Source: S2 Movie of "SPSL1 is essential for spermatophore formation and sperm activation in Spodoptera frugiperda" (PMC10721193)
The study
SPSL1 encodes a trypsin-type serine protease of the seminal fluid. The authors made loss-of-function mutants with CRISPR/Cas9 and studied what the gene does in male reproduction. Moths make two kinds of sperm: eupyrene (with nuclei, in bundles) and apyrene (without nuclei). During mating both are delivered to the female in a spermatophore, a structure formed inside her copulatory bursa.

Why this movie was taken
It shows apyrene sperm collected from the spermatophores of wild-type females 1 hour after copulation with SPSL1-mutant males. The matching S1 Movie shows the same after mating with wild-type males. Single grey panel, apparently transmitted light without fluorescence, taken on a Nikon Ti-E microscope. No structures are labelled in the frames. Scale bar 50 µm. No clock is printed, and the frame interval and real duration are not stated; many frames of the file are repeats.

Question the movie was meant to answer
How do the apyrene sperm behave in this sample, and do they move?

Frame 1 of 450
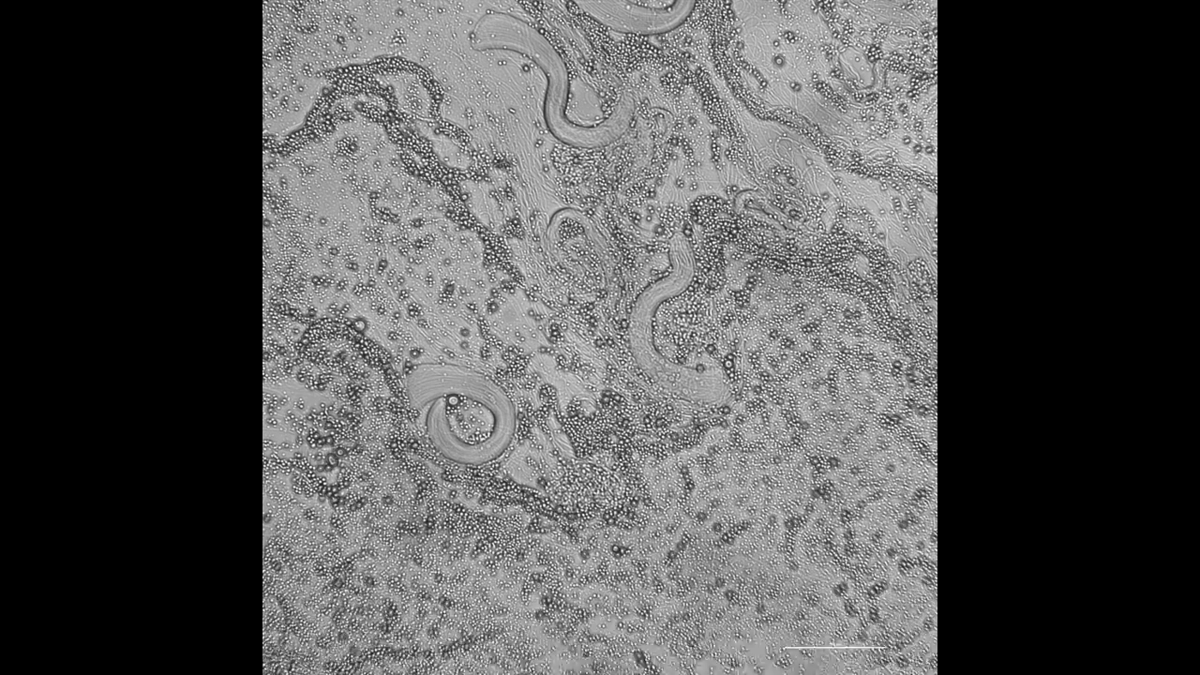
The sample is a male's ejaculate one hour after delivery, taken from the female's spermatophore, where sperm and seminal secretions mix. The broad, curved bands, roughly 10–15 µm across and finely striated lengthwise, are most likely eupyrene bundles: many nucleated sperm still packed side by side, one of them curled into a ring. The fine, hair-like filaments lying in loose, roughly parallel tracts between them are probably the apyrene sperm, which in moths normally separate from their bundles before leaving the male. The abundant refractile granules, scattered or piled along strands, are probably seminal secretion.

In the silkmoth, apyrene sperm stay quiescent inside the male and start swimming in the spermatophore, when a trypsin-like protease from the male's glands acts on them. Their beating is thought to stir the contents and help eupyrene bundles come apart. SPSL1 is a candidate for such an activator, so this mutant ejaculate tests whether apyrene sperm can become motile without it.

At this moment both sperm types appear to have been transferred, and several eupyrene bundles remain compact, so their dissociation is incomplete here. One still image cannot show whether the filaments beat; later frames must show them bending or displacing granules.

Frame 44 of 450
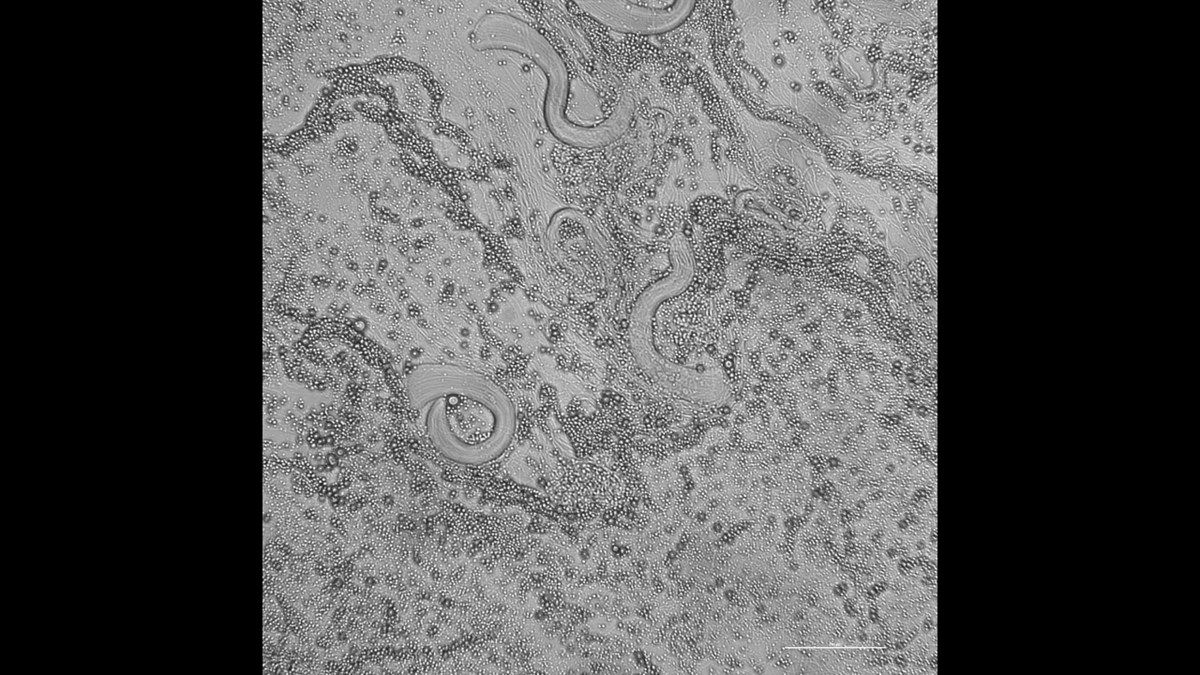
The apyrene sperm show no sign of swimming over this interval. The hair-like filaments beside and between the eupyrene bundles keep the same curves and spacing, whereas beating flagella would be caught in a different shape at each sampled moment. The eupyrene bundles also stay compact: the curled one keeps its ring, and none visibly frays or loosens.

The fluid around them is moving, however. Loose seminal granules beyond the curled bundle stream past its outer side in one consistent direction, the fastest by about 3–5 µm over this interval, while the dense granule strands stay in place. Neighbouring granules travel together along smooth lanes, which fits a passive current through the preparation rather than flagella, which would jostle them to and fro. The current also shows that real time has passed despite the repeated frames. A few weakly moving sperm hidden beneath the granules cannot be excluded.

Quiescent apyrene sperm would fit a missing activation step in the mutant ejaculate. Damage during collection could also leave sperm still, so the wild-type movie is the needed control.

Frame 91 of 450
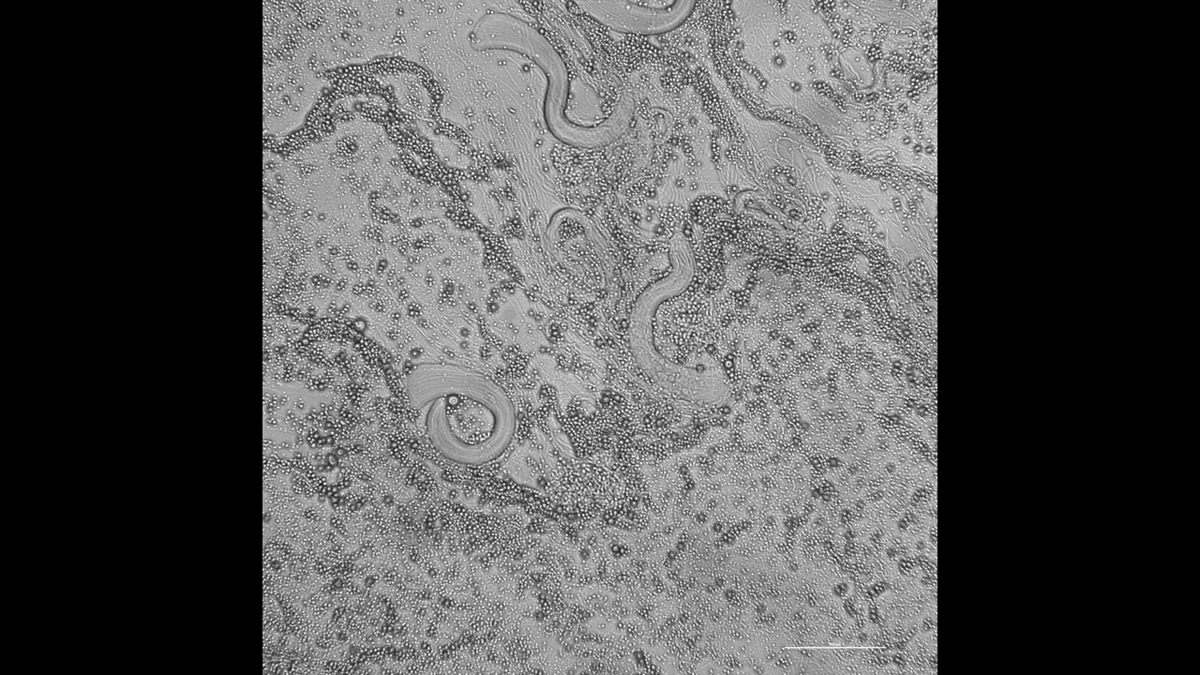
The apyrene sperm still appear quiescent: the filaments running between the eupyrene bundles keep the same bends and spacing throughout, with no travelling wave or displacement. The eupyrene bundles also hold their shape, and none visibly releases sperm.

The seminal granules serve as tracers of any stirring. Those enclosed by the curled bundle and those packed along strands barely move, whereas loose granules just outside that bundle keep streaming past it in the same direction as before, by up to about 3–4 µm, and the small dark clusters among them change shape as they are carried along. With neighbouring filaments still and the direction unchanged, this is more likely a passive current than the pull of beating flagella, although sperm hidden under the granules could contribute.

The ejaculate therefore shows transport of loose secretion but no sign of the back-and-forth mixing that active apyrene sperm are thought to provide. That fits failed activation without SPSL1, but stillness of the sperm alone cannot separate unactivated from dead ones.

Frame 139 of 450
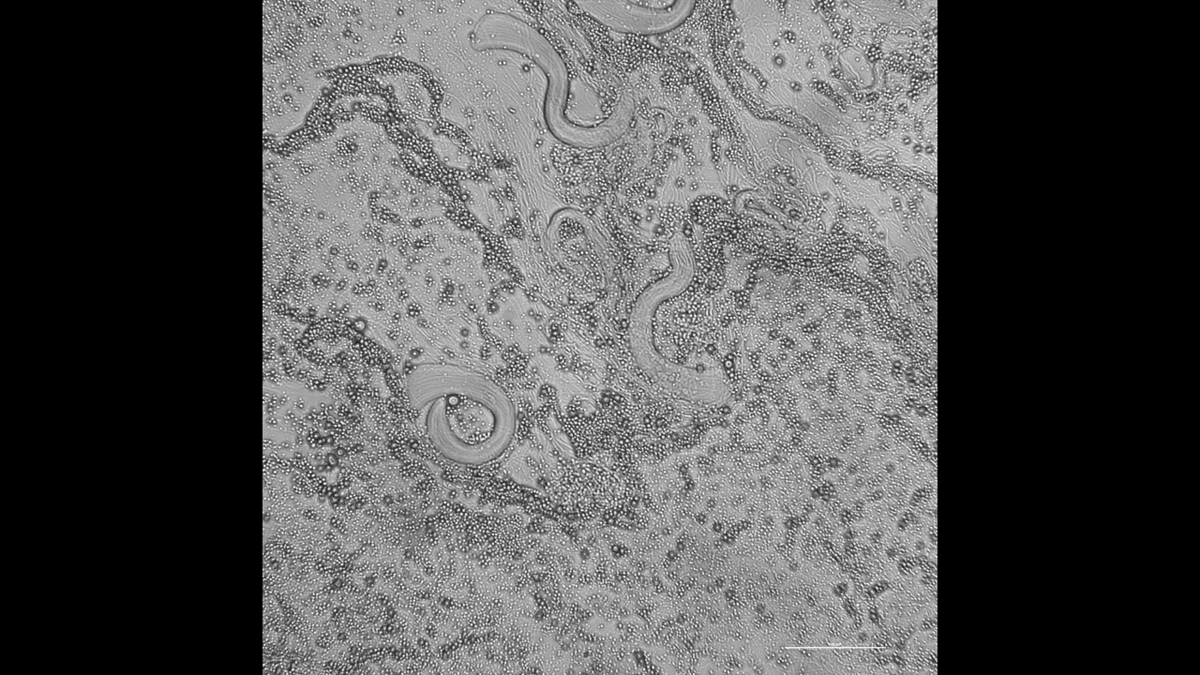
The apyrene sperm remain quiescent: no filament in the granule-poor lanes, where beating would be easiest to see, changes its curve or spacing beyond a slight sway near the free tip of one S-shaped bundle, and the eupyrene bundles stay packed. The loose seminal granules beside the curled bundle continue their one-way drift of a few micrometres, so fluid is flowing around sperm that do not themselves bend.

Sperm beating intermittently would probably have shown a changed posture in at least one of these samples, so continued stillness weakens the idea that we merely caught a pause. The drifting granules strengthen this, because they show that enough time passes between samples for small bodies to move visibly. The support is still limited, because repeated frames leave the real time unknown and short bursts between samples could be missed. The simplest reading remains that these sperm never received, or did not respond to, the activating signal.

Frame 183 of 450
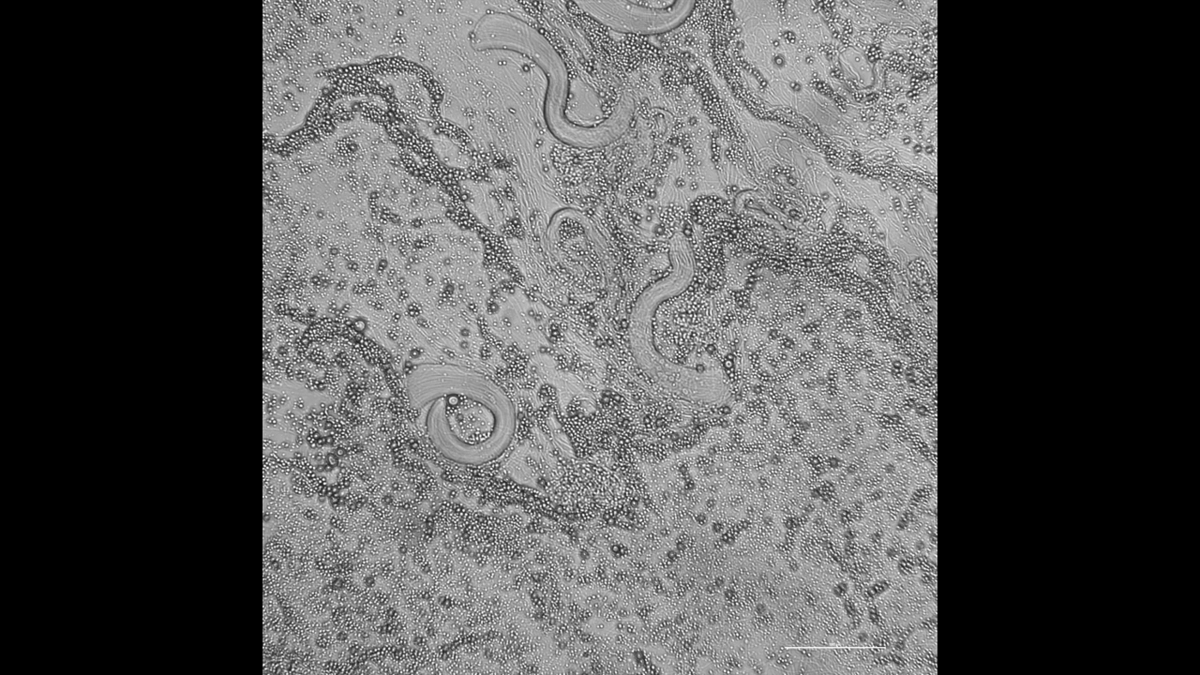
The apyrene sperm remain quiescent: the exposed filaments beside the eupyrene bundles keep their curves and spacing, and none sweeps aside the granules lying against it. The eupyrene bundles also show no loosening.

The change is again among the loose seminal granules outside the curled bundle, which advance a few micrometres along the same path, so that clusters break up and regroup as they travel. The current is not confined to one spot: granules in the loose field farther from the ring move the same way more slowly, and another lane runs beside the strand farthest from it. Brownian jitter cannot explain such shared direction. A slow fluid flow does, with the compact bundles, the dense strands and the granules enclosed by the ring stuck, packed or sheltered from it. Weakly moving sperm beneath the flowing layer remain possible, but no filament is seen bending there.

The motion present is transport rather than stirring. That fits failed activation in the mutant's ejaculate, though it does not show whether these sperm could still respond to an activating protease.

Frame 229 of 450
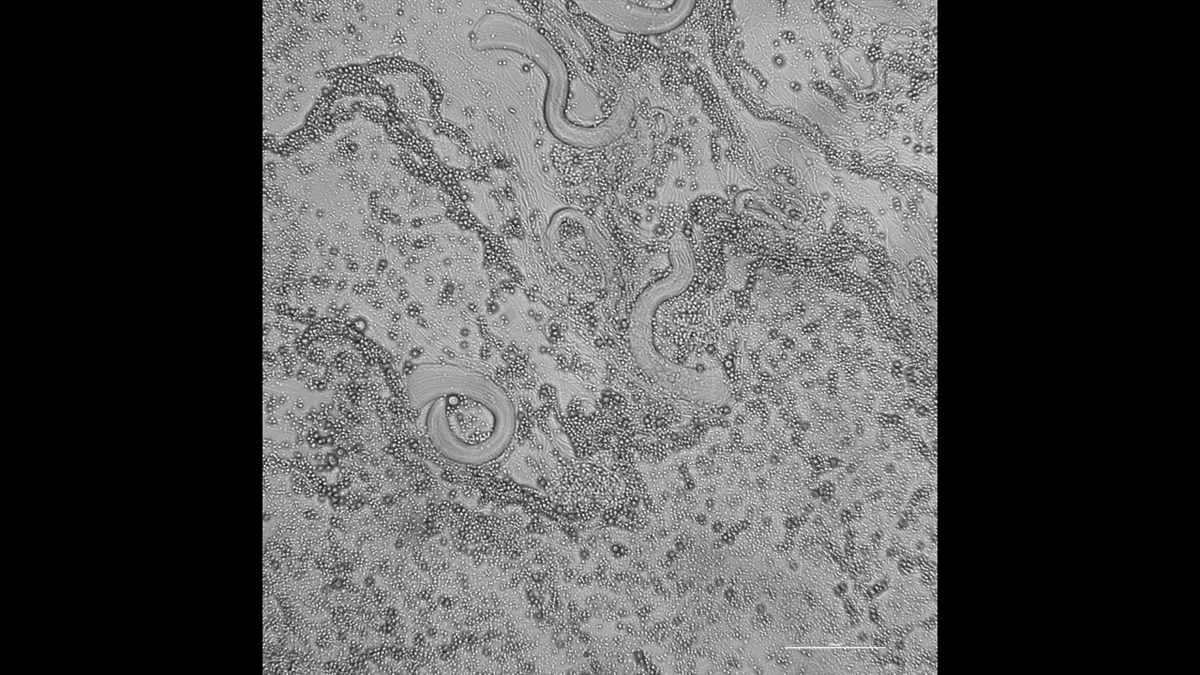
The apyrene sperm remain quiescent halfway through the movie: the exposed filaments keep their curves and spacing, and the granules lying against them are not swept aside. The eupyrene bundles also stay compact, and the one curled into a ring neither unwinds nor frays.

The loose seminal granules outside that ring keep streaming past it at much the same pace and in the same direction. A diffuse dark patch among them stays in place while individual granules slide through the area, so it is probably something held in depth or a spot where granules keep piling up, rather than part of the moving layer. A current this steady is what draining or evaporating fluid would drive; stirring by sperm should wax, wane and change direction.

The ejaculate therefore still shows no sperm-driven stirring, as expected if apyrene activation failed, though the stillness cannot tell us whether these sperm are alive and merely unactivated.

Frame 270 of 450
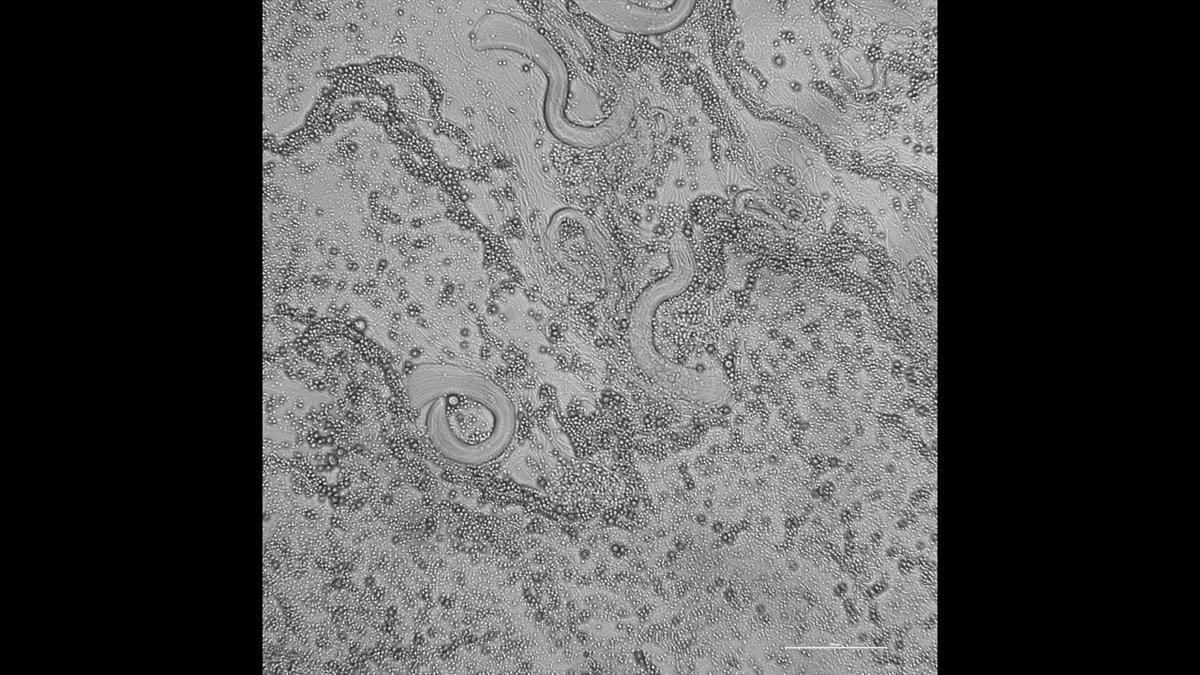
The apyrene sperm remain quiescent: the exposed filaments keep their curves, and the granules resting against them stay put. The eupyrene bundles remain compact, with the curled one still closed around the same enclosed granules.

Outside that ring the loose seminal granules continue their one-way drift, about 1.5 µm for a typical granule and 3–4 µm in the fastest lanes. The diffuse patch keeps its place and darkness while different granules pass through it, so its changing outline reports their passage rather than fading material. A sperm moving above or below the focal plane there cannot be ruled out, but no filament appears.

That the enclosed granules hold their arrangement beside a moving layer suggests that the coil shelters them from the current and that no flagella are stirring inside it. This adds consistency to the failed-activation reading rather than new evidence, since unactivated and dead sperm would look alike here.

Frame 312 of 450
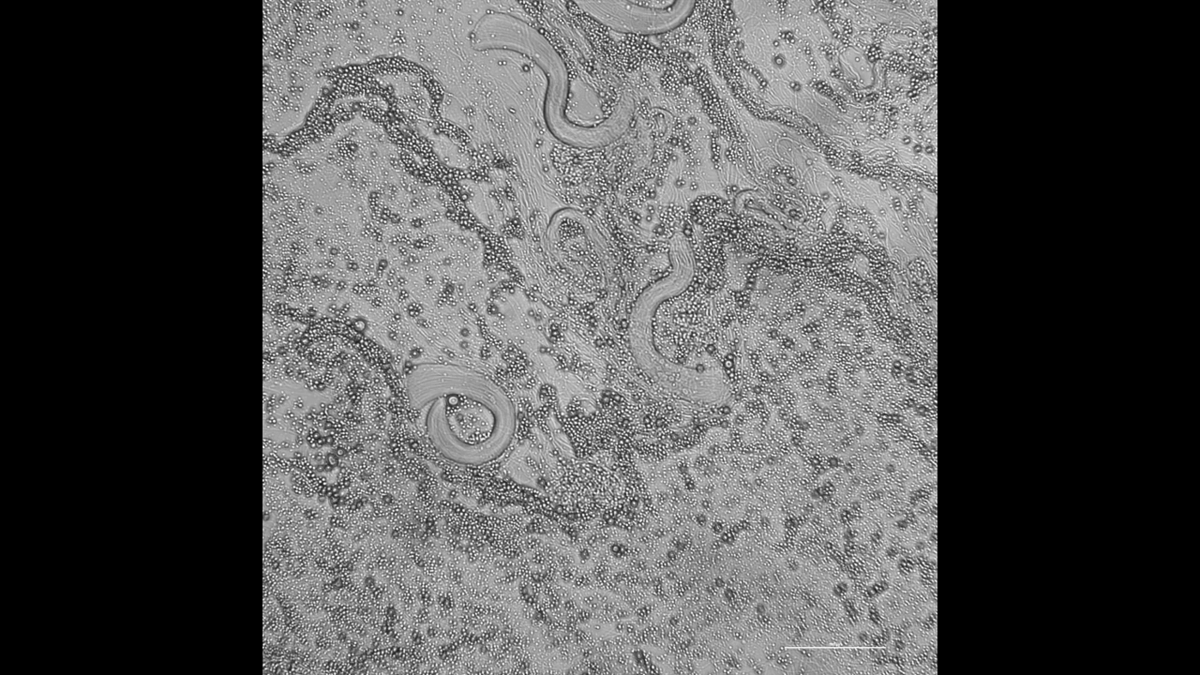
The apyrene sperm remain quiescent: the filaments exposed beside the eupyrene bundles keep their curves and spacing. The bundles stay packed, with the curled one still closed.

The loose seminal granules outside the ring move on by another few micrometres in the same direction, and the diffuse patch among them neither fades nor travels. The current is smooth, whereas a flagellum should push granules back and forth.

The small granules enclosed by the ring still hold their arrangement and jitter less than the loose ones. Because granules a few tens of micrometres away move freely, this cannot mean that no real time has passed, nor that the whole ejaculate has set into a gel. The enclosed granules are more likely stuck to the glass, crowded or held in a local pocket of viscous secretion. The case for failed activation rests mainly on filaments that do not bend while fluid moves nearby, and it still does not separate unactivated sperm from dead ones.

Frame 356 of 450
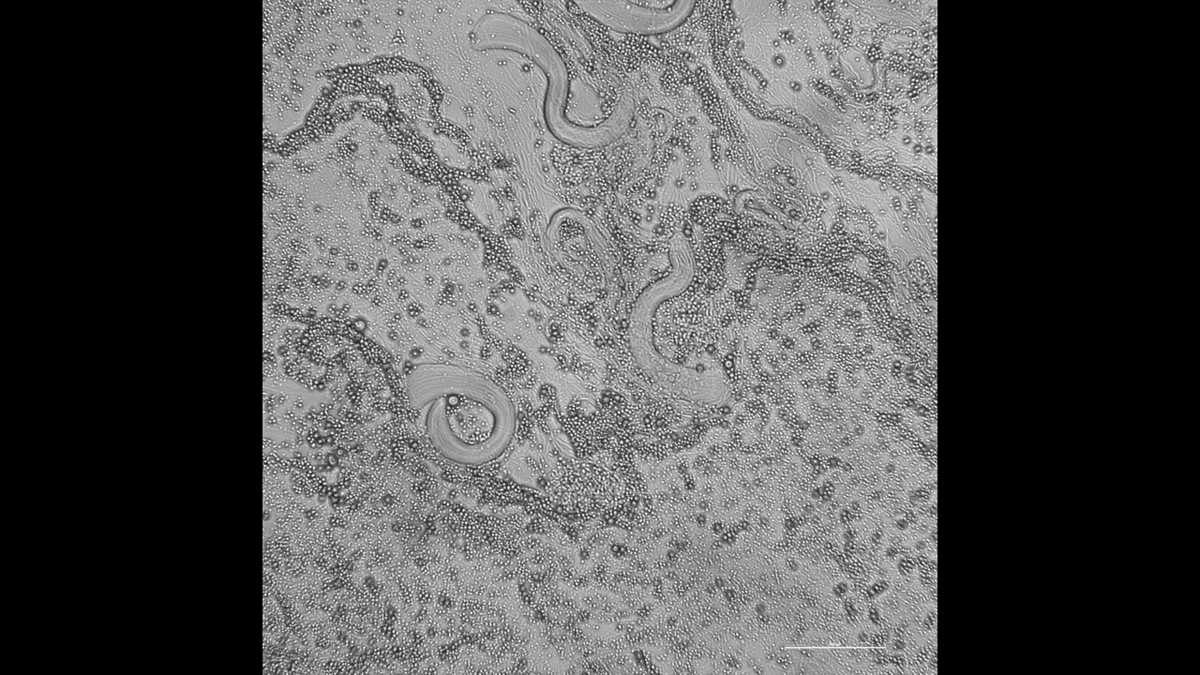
The apyrene sperm remain quiescent, with the exposed filaments between the eupyrene bundles keeping their curves and spacing. The bundles also stay packed, and the curled one still encloses the same granules.

The loose seminal granules outside that ring continue to stream past it, by up to about 3–5 µm, while the diffuse patch stays where it was. The unchanging direction fits a passive current better than beating, which should repeatedly bend a filament or jostle the granules around it.

The intact bundles have two possible explanations that this movie cannot separate. They may lack the stirring that active apyrene sperm are thought to supply, or they may directly lack digestion of the material holding eupyrene sperm together. The second is plausible, because the silkmoth activator both starts apyrene motility and dissociates eupyrene bundles (PMC10926456), and silkmoth mutants of another seminal protease, Ser1, keep their bundles intact (PMC8867212). Wild-type bundles at the same hour would show whether these should have loosened by now.

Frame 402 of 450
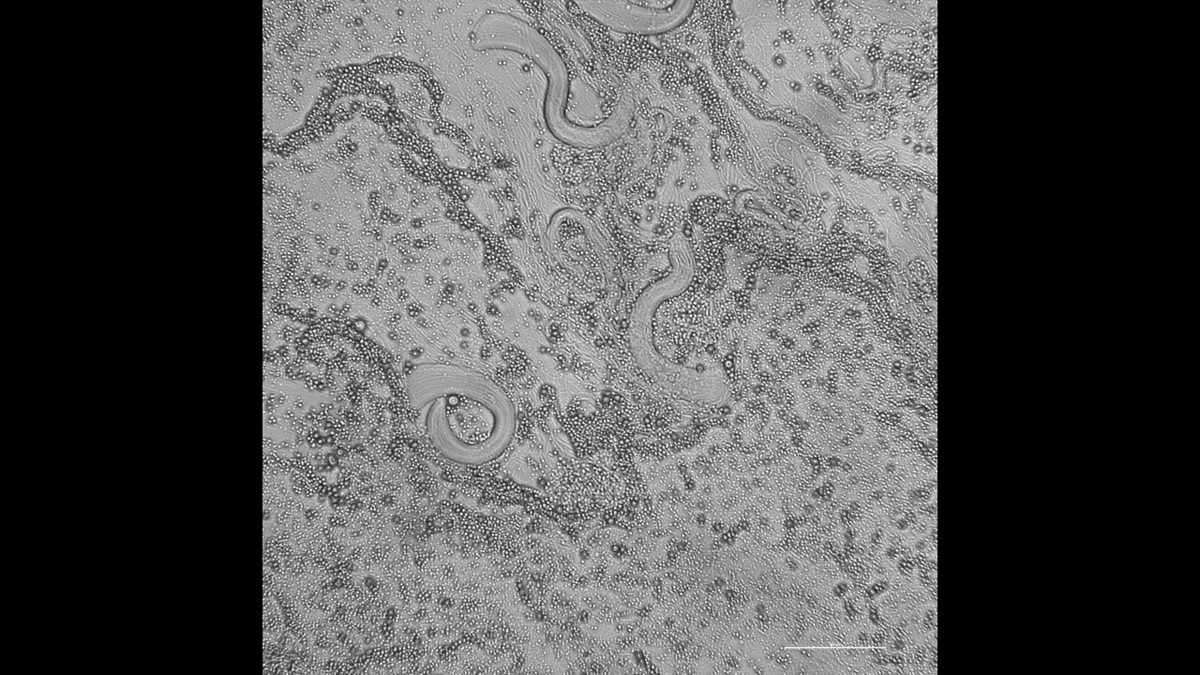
The apyrene sperm remain quiescent: the exposed filaments beside the eupyrene bundles keep their curves and spacing, and the bundles, including the one closed into a ring, neither unwind nor shed sperm.

The loose seminal granules outside that ring do not hold still: they keep streaming past it by up to 3–5 µm, as fast as at the start, and the diffuse patch persists among them. The current has neither slowed nor turned, so it is probably driven by the preparation rather than by any cell.

Because every clearly exposed filament fails to beat, whether it lies beside the current or away from it, the quiescence looks general rather than confined to sperm trapped under granules. That fits a missing activating signal in the SPSL1-mutant semen, although adhesion to the glass, locally viscous secretion, or death would look the same. Adding trypsin to such a sample would test whether they can still respond.

